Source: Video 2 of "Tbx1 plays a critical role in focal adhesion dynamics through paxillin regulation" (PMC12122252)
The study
The authors use siRNA to lower Tbx1 in cultured C2C12 cells, an undifferentiated mouse myoblast line, and examine focal adhesions, the sites where integrins link the extracellular matrix to the actin cytoskeleton, together with cell spreading and adhesion signalling.

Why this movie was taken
It is the Tbx1-knockdown half of a pair; Video 1 shows a cell given non-targeting control siRNA. The cells were transfected with siRNA, then 24 h later with vinculin-GFP (green), which marks focal adhesions, and imaged live 48 h after siRNA on glass-bottomed dishes. The caption calls this a migrating Tbx1-depleted cell. Single panel, one colour, spinning disc confocal. The methods give 2-3 h of imaging under steady-state conditions; the frame interval is not stated, and no clock or scale bar is visible in the frames supplied. The file has 241 frames but only about 61 distinct ones, so many are repeats.

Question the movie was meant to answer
How do individual vinculin-GFP-marked adhesions form, persist and disappear over time in a cell with reduced Tbx1?

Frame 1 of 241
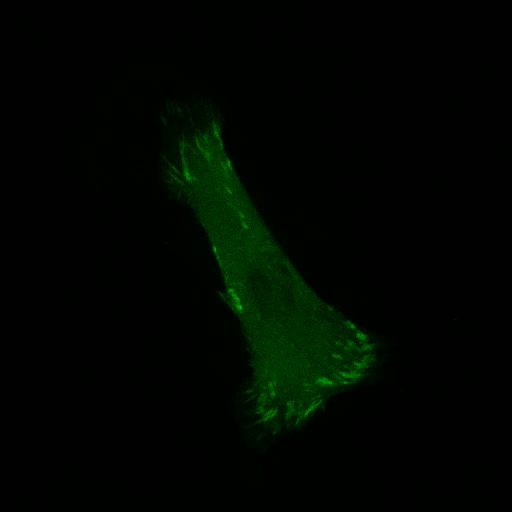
This C2C12 myoblast holds its dish through focal adhesions, where integrins bind matrix outside and talin links them to actin inside. When actomyosin pulls, talin stretches and exposes sites that recruit vinculin, which reinforces the link, so vinculin-GFP marks adhesions that are probably bearing load. In other migrating cells, small adhesions form beneath a protruding edge, and those under tension mature and elongate along their actin bundles. They later disassemble under the body or at the rear, letting the cell advance. The movie asks how this cycle runs when Tbx1 is reduced. Tbx1 is a transcription factor, so any effect probably comes through altered expression of adhesion or signalling genes.

The cell is already spread and polarised, with vinculin concentrated in elongated plaques at its extremities: two corners of the broad end, joined by a concave edge, and the narrower opposite end. The plaques mostly point along the likely lines of pull, and a few lie along the flanks, as expected if tension is focused at these anchor points. Much vinculin remains diffuse in the cytoplasm, a pool available for recruitment, and the dimmer central area is probably the nucleus. One frame cannot show which end leads, how long plaques last, or whether Tbx1 loss has changed them.

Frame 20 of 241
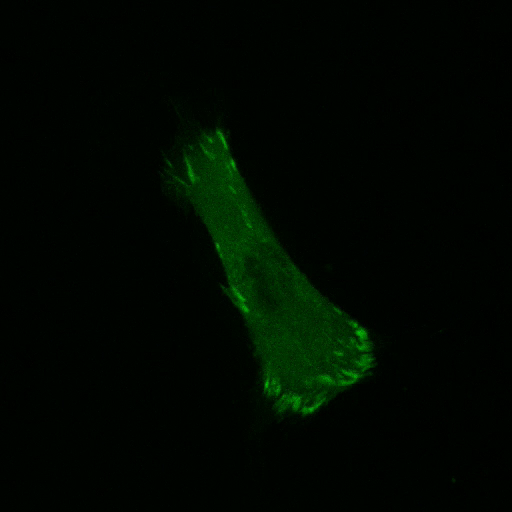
The cell pulls in its margins while keeping most of its anchors. At the corner of the broad end below the nucleus, on the same side as the large flank plaque, the thin, splayed outermost adhesions are lost and the corner draws inward, leaving a compact, brighter vinculin cluster. The narrow end also shortens, with faint strands beyond it that are probably retraction fibres. Local actomyosin contraction probably outpaced the outermost integrin attachments, which released or slid inward. The opposite corner holds its position, and its plaques become denser along the edge, consistent with vinculin recruitment under load, although crowding or a small focus change could contribute.

The flank plaques and several at the narrow tip persist with slight shifts, so turnover is uneven within this one cell. The whole change falls within one recorded step. The file holds 25 distinct images, so if they span 2-3 h evenly this took no more than 5-7.5 min. With both ends drawing in, neither is clearly leading, and a Tbx1 effect cannot be judged without the control.

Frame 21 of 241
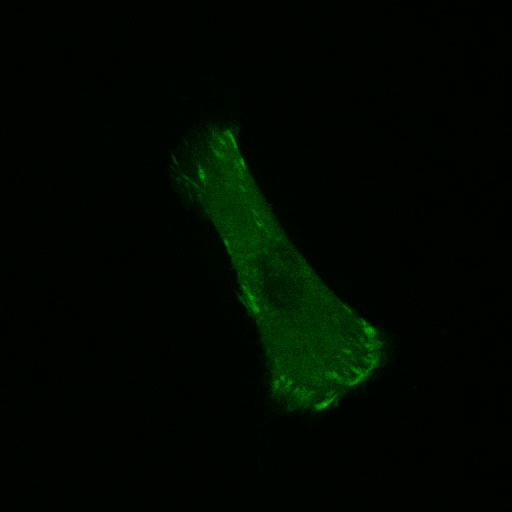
The cell reworks individual adhesions while its overall anchorage holds. Nearly all the plaques, and a faint speck on the dish, move together by a similar amount, so this is mostly a shift of the dish, not migration. Against that shift, the corner below the nucleus changes most: several plaques in the cluster lose definition and spread into a dimmer patch, while the innermost one, beside the concave edge, stays bright. Vinculin is probably leaving some of these adhesions as their load falls or passes to neighbours, though slight defocus could also soften them. The flank plaque persists and looks less divided, while a long plaque near the narrow tip shortens. At the opposite corner the plaques remain, their edge smooths, and a thin, faint veil appears just ahead of them, probably the start of an actin-driven protrusion.

If the distinct images evenly span 2-3 h, this step covers 5-7.5 min, so partial turnover is rapid and local. The cell as a whole shows no dominant leading edge yet.

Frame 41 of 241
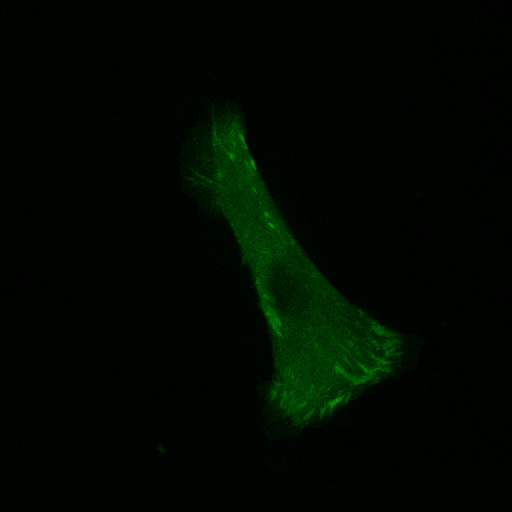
The cell has switched from pulling in to spreading, extending both ends and building adhesions under the new margin. At the broad end, both corners push outward beyond the overall shift of the dish. A faint, thin veil lies ahead of their plaques, probably a lamella driven by actin polymerisation. Below the nucleus, the dim patch and short plaques give way to slender, radiating adhesions, consistent with new attachments elongating along actin under tension. The bright plaque beside the concave edge persists.

The narrow end lengthens too, gaining a long, thin adhesion while a compact plaque nearby largely disappears. The flank plaque loses its outer spikes and comes to lie further inward and toward the broad end, suggesting sliding under contraction, though disassembly and regrowth could look similar. With both ends extending, the cell stretches without a clear direction of travel.

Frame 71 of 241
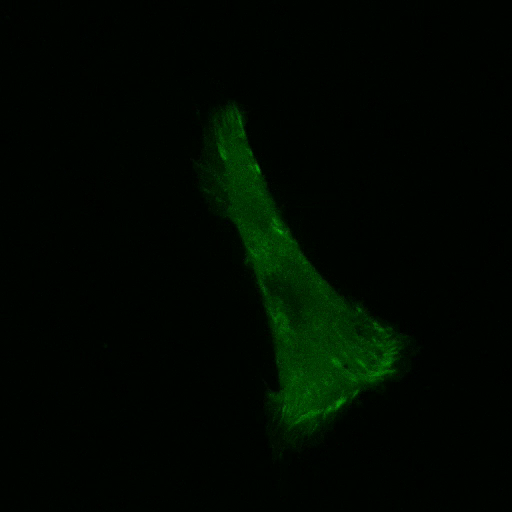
The cell weakens its mid-body anchor while extending and reorganising the corner below the nucleus. Beside the nucleus, the large flank plaque loses vinculin stepwise, fading from a bright streak to a dim, broken patch with about half the contrast it had in the first frame. Plaques at the corner opposite keep their contrast during this decline, so loss of vinculin fits better than defocus, although the remaining patch means the site may not be fully dismantled. Load has probably shifted to the ends.

At the extending corner, separate adhesions first line up as oblique spikes, then join into a nearly continuous band along the concave edge, with a thin, finely streaked lamella beyond. The band probably follows an actin bundle pulling between the corners.

The opposite corner keeps its adhesions while its thin veil draws back and then forms again, so the two corners are not in step. There the long curved plaque thins and small vinculin-poor gaps open, of uncertain cause. Near the narrow end, the slender side adhesions fade while a compact plaque appears. If recording evenly spans 2-3 h, this took roughly 15-22 min. The cell still shows no clear net advance.

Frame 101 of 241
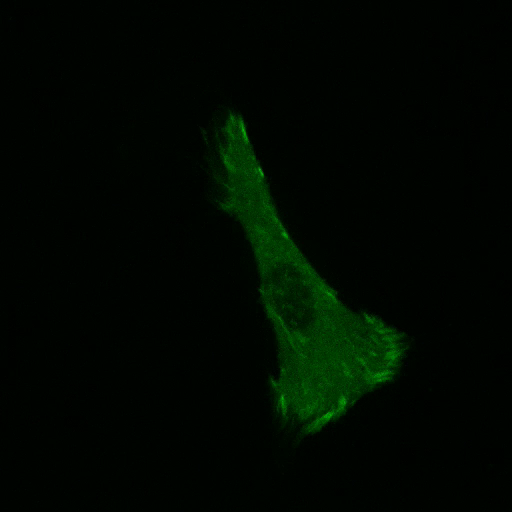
The cell goes from spreading back to pulling in, its second contraction, and thickens its anchors as the margins withdraw. Below the nucleus, the band along the concave edge splits into oblique adhesions. The thin lamella then recedes, leaving a broad plaque beside that edge and a separate one on the corner's outer side. At the opposite corner the veil also withdraws, the vinculin-poor gaps close and the plaques crowd into a dense row. Actomyosin pull probably outpaces actin polymerisation here, with load recruiting vinculin, although crowding could contribute. Beside the narrow end, the side lamella first gains small adhesions, then narrows to splayed strands.

The dim flank patch sharpens into thin parallel streaks at about the same place on the dish, then thins to one faint line. Its contrast stays near half that of the original plaque, so the anchor was reorganised rather than restored, and part of the change may be focus, since detail over the nucleus sharpened too. Anchors renew locally without clear net advance.

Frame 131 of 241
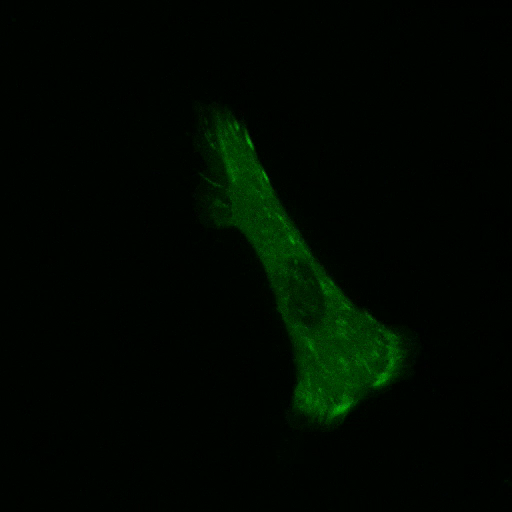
The cell first completes its pull-in at the broad end, then returns to spreading at all three extremities. Below the nucleus, the corner draws well inward, and its outer-side plaque and the one beside the concave edge come together in a compact cluster, leaving faint traces outside that are probably retraction fibres. Contraction probably made these adhesions slide or be replaced further in. The opposite corner barely retreats, and its oblique plaques merge into a dense curved row, consistent with firmer anchorage.

Thin veils then appear ahead of both corners, probably from actin polymerisation, while the curved row thins and the lower cluster blurs, keeping one strong plaque each beside the concave edge. Slight defocus may contribute. Beside the narrow end, splayed strands widen into a lamella with slender new adhesions, and the tip also lengthens. The flank line fades to a short remnant, so load is probably borne mainly at the ends. Ground lost at one corner and gained at the narrow end hints at a front there, but the opposite corner also protrudes.

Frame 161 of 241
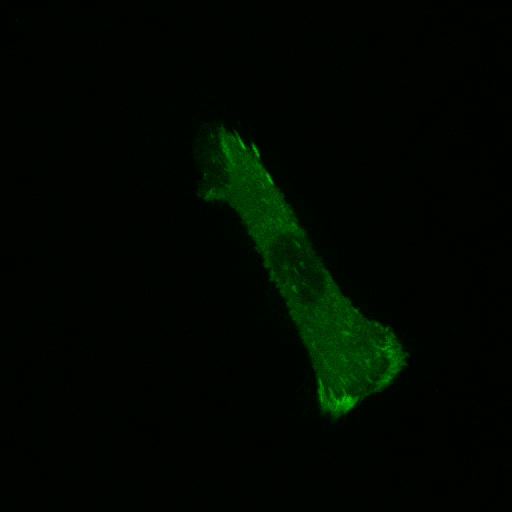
The cell ends its brief spreading phase and pulls in for a third time, while the opposite corner turns its protrusion into adhesions. There, the thin veil gives way first to spiky protrusions, then to a dense rim of short, radial vinculin plaques, consistent with new attachments maturing under load. The corner below the nucleus narrows sharply from its outer side, and its blurred cluster resolves into bright spikes converging on a compact anchor. Contraction has probably concentrated pull on fewer sites there, recruiting vinculin.

The narrow tip also withdraws and its side lamella shrinks, leaving a few sharp plaques, while most of the small ones along the flank fade. Both flanks become finely scalloped, perhaps because membrane folds or small protrusions form as the cell shortens, though small attachment points are possible.

Measured against the dish, the nucleus moves toward the narrow end by nearly half its own length, and the corner below it gives up ground that the last spreading phase did not win back. The cell body is therefore shifting, with the broad end behaving more like a rear. The narrow end's own retreat means that it is not yet a steady front.

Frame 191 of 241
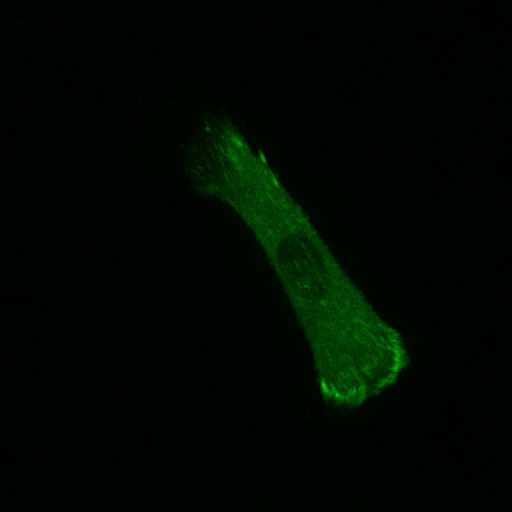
The cell's two ends now behave differently: the narrow end builds a broad adhesive front, while the broad end briefly spreads and then pulls back. Beside the narrow tip, the side lamella widens and fills with fine, roughly parallel vinculin streaks, probably young adhesions aligning with actin. The long plaque at its inner border breaks into shorter, softer patches, so older attachments seem to be replaced by many smaller ones.

At the broad end, the cluster below the nucleus opens into separate spikes and faint veils appear ahead of both corners. These then withdraw, and vinculin condenses into a short arc below the nucleus and a bright curved rim at the opposite corner, probably from renewed pull, though crowding could contribute. Two adhesions on the flank near the narrow tip persist throughout, while those closest to the tip vanish. The flank scallops smooth out, consistent with membrane slack being taken up as the cell lengthens.

My earlier hint of a front at the narrow end regains support, though net migration remains unproven.

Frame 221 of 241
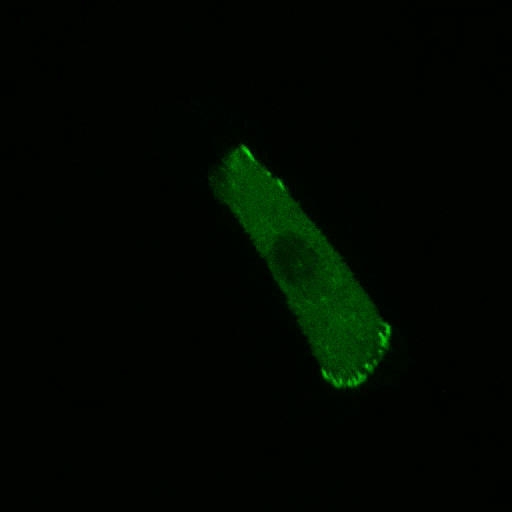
The cell enters another whole-cell contraction and dismantles the front it had built at the narrow end. There, the lamella loses its fine vinculin streaks and withdraws, so those young adhesions probably never became firm enough to resist actomyosin pull. A bright plaque marks one edge of the retracted tip. Of the two flank adhesions nearby, the one nearer the nucleus persists, while the other dwindles or is replaced.

At the broad end, the veils and nearly continuous rim shrink inward, and vinculin resolves into short radial plaques, with the edge first indented between the corners. Smaller plaques then bridge this gap as the margin rounds out, probably because tension is shared among more anchors.

The flank scallops return as the cell shortens, supporting membrane slack. Streaks over the nucleus fade and it looks rounder, consistent with less stretch, though a focus change could contribute. The narrow-end front was therefore transient, and repeated stretching and contraction, without clear net advance, remains the better description.

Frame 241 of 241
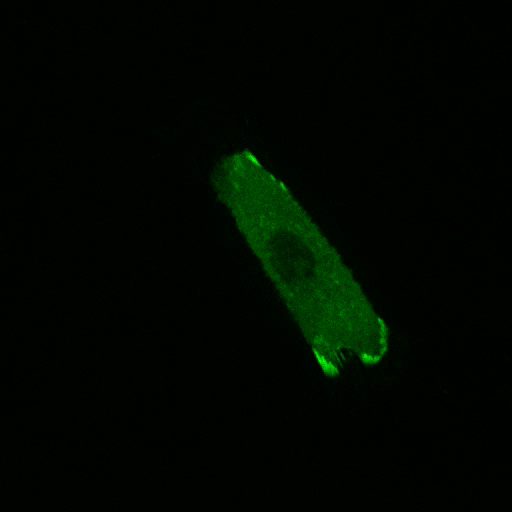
The broad end loses its middle anchors as the cell keeps contracting, leaving load on two corner adhesions. First the rounded margin flattens: vinculin gathers into a brighter cluster at the corner below the nucleus, the small bridging plaques become oblique spikes, and the opposite corner's short plaques merge into a rim. The edge between them then gives way in a single recorded step, probably 5-7.5 min, opening a deep notch. Fine parallel strands within it are probably retraction fibres, suggesting that the membrane pulled back faster than every attachment could release. The corners stay attached but also draw inward slightly, one by a thick, elongated plaque and the other by a curved rim, consistent with transferred load recruiting vinculin.

The narrow tip withdraws slightly but keeps its edge plaque. On the flank nearby, one adhesion has kept its place on the dish since the first frame, so an anchor lasting the whole recording coexists with bridging plaques that lasted only a few steps. This cell ends about a quarter shorter than it began, after repeated spreading and contraction, without sustained advance; whether reduced Tbx1 causes this pattern requires the control.

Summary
Focal adhesions link integrins through talin and vinculin to actin, so the cell's grip depends on the balance between actin-driven protrusion and actomyosin pull. The file holds 25 distinct images. If they span 2-3 h evenly, each step is 5-7.5 min, and this cell first drew in its margins (by frame 20, about 5-8 min). It then spread at both ends with slender new adhesions (frames 41-71, about 20-53 min). It withdrew by frame 101 (50-75 min) and cycled again through frames 131-161 (65-120 min). By frame 191 (95-142 min) a lamella at the narrow end held many fine adhesions, but it collapsed by frame 221 (110-165 min).

Vinculin repeatedly spread into radiating adhesions during extension and gathered into dense plaques during retraction, consistent with load-dependent recruitment, although crowding could contribute. By frame 241 (120-180 min) the cell covered about 36% less area and was about a quarter shorter, with a notched broad end between two bright corner anchors. Relative to the dish, the nucleus stayed in place until about frame 131, then moved most of its own length toward the narrow end. The broad end withdrew behind it, while the narrow end gained ground and later lost it. The cell body therefore shifted mainly by rear retraction, without a sustained advancing front.

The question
The movie answers this partly. Adhesions form under extending margins as slender or fine streaks (frames 41, 131, 191). Some are replaced by compact plaques as the margin retracts (frames 101, 161, 241). Others vanish when it withdraws, including the narrow-end streaks and the plaques that bridged the broad end (frames 191-241). In the last contraction the remaining adhesions become fewer and brighter.

Lifetimes vary widely. Many margin adhesions change within one or a few steps. One flank adhesion near the narrow end keeps its place on the dish in all 25 images, so it lasts at least the 2-3 h recorded. A second on the same flank, closer to the nucleus, persists from the first frame to about frame 151 (75-113 min), then fades. In other cultured cells, adhesions lasted about 55 min on average, within a reported range of 20-90 min (PMC6639384), so the first is unusually durable. Coarse sampling, sliding, merging and focus changes prevent tracking most others.

The control cell in Video 1 looks different: it spreads, keeps many adhesions along a broad front and under its body, moves that way and draws its rear into a long tail. One cell of each kind cannot show that reduced Tbx1 causes the difference.

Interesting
1. The cell repeatedly spreads and contracts, ending smaller. Its area peaks near frames 31, 81, 136 and 181, about every five steps (25-38 min), with later peaks smaller. In other cells, high RhoA precedes retraction and rising Rac1 precedes protrusion (PMC8942371). That could explain this, or light damage could weaken spreading late on. The cycling is clear; its regularity and cause are uncertain. Image Rho and Rac biosensors in control, knockdown and rescued cells, vary light dose, and inhibit ROCK.

2. The flanks become scalloped as the cell shortens (frames 161, 221, 241) and smooth as it lengthens (frame 191). Slack membrane stored in folds could explain this; I am moderately confident of the association, less of the mechanism. Image a membrane dye with actin, and measure membrane tension with a tension probe.

3. The broad edge gives way between two vinculin-rich corners, leaving fine strands (frame 241). Load may have shifted to the corners after weaker middle attachments failed, though local signalling could have disassembled those first. The notch is certain, the load transfer a guess. Combine traction force microscopy or a vinculin tension sensor with faster imaging of integrin and actin.

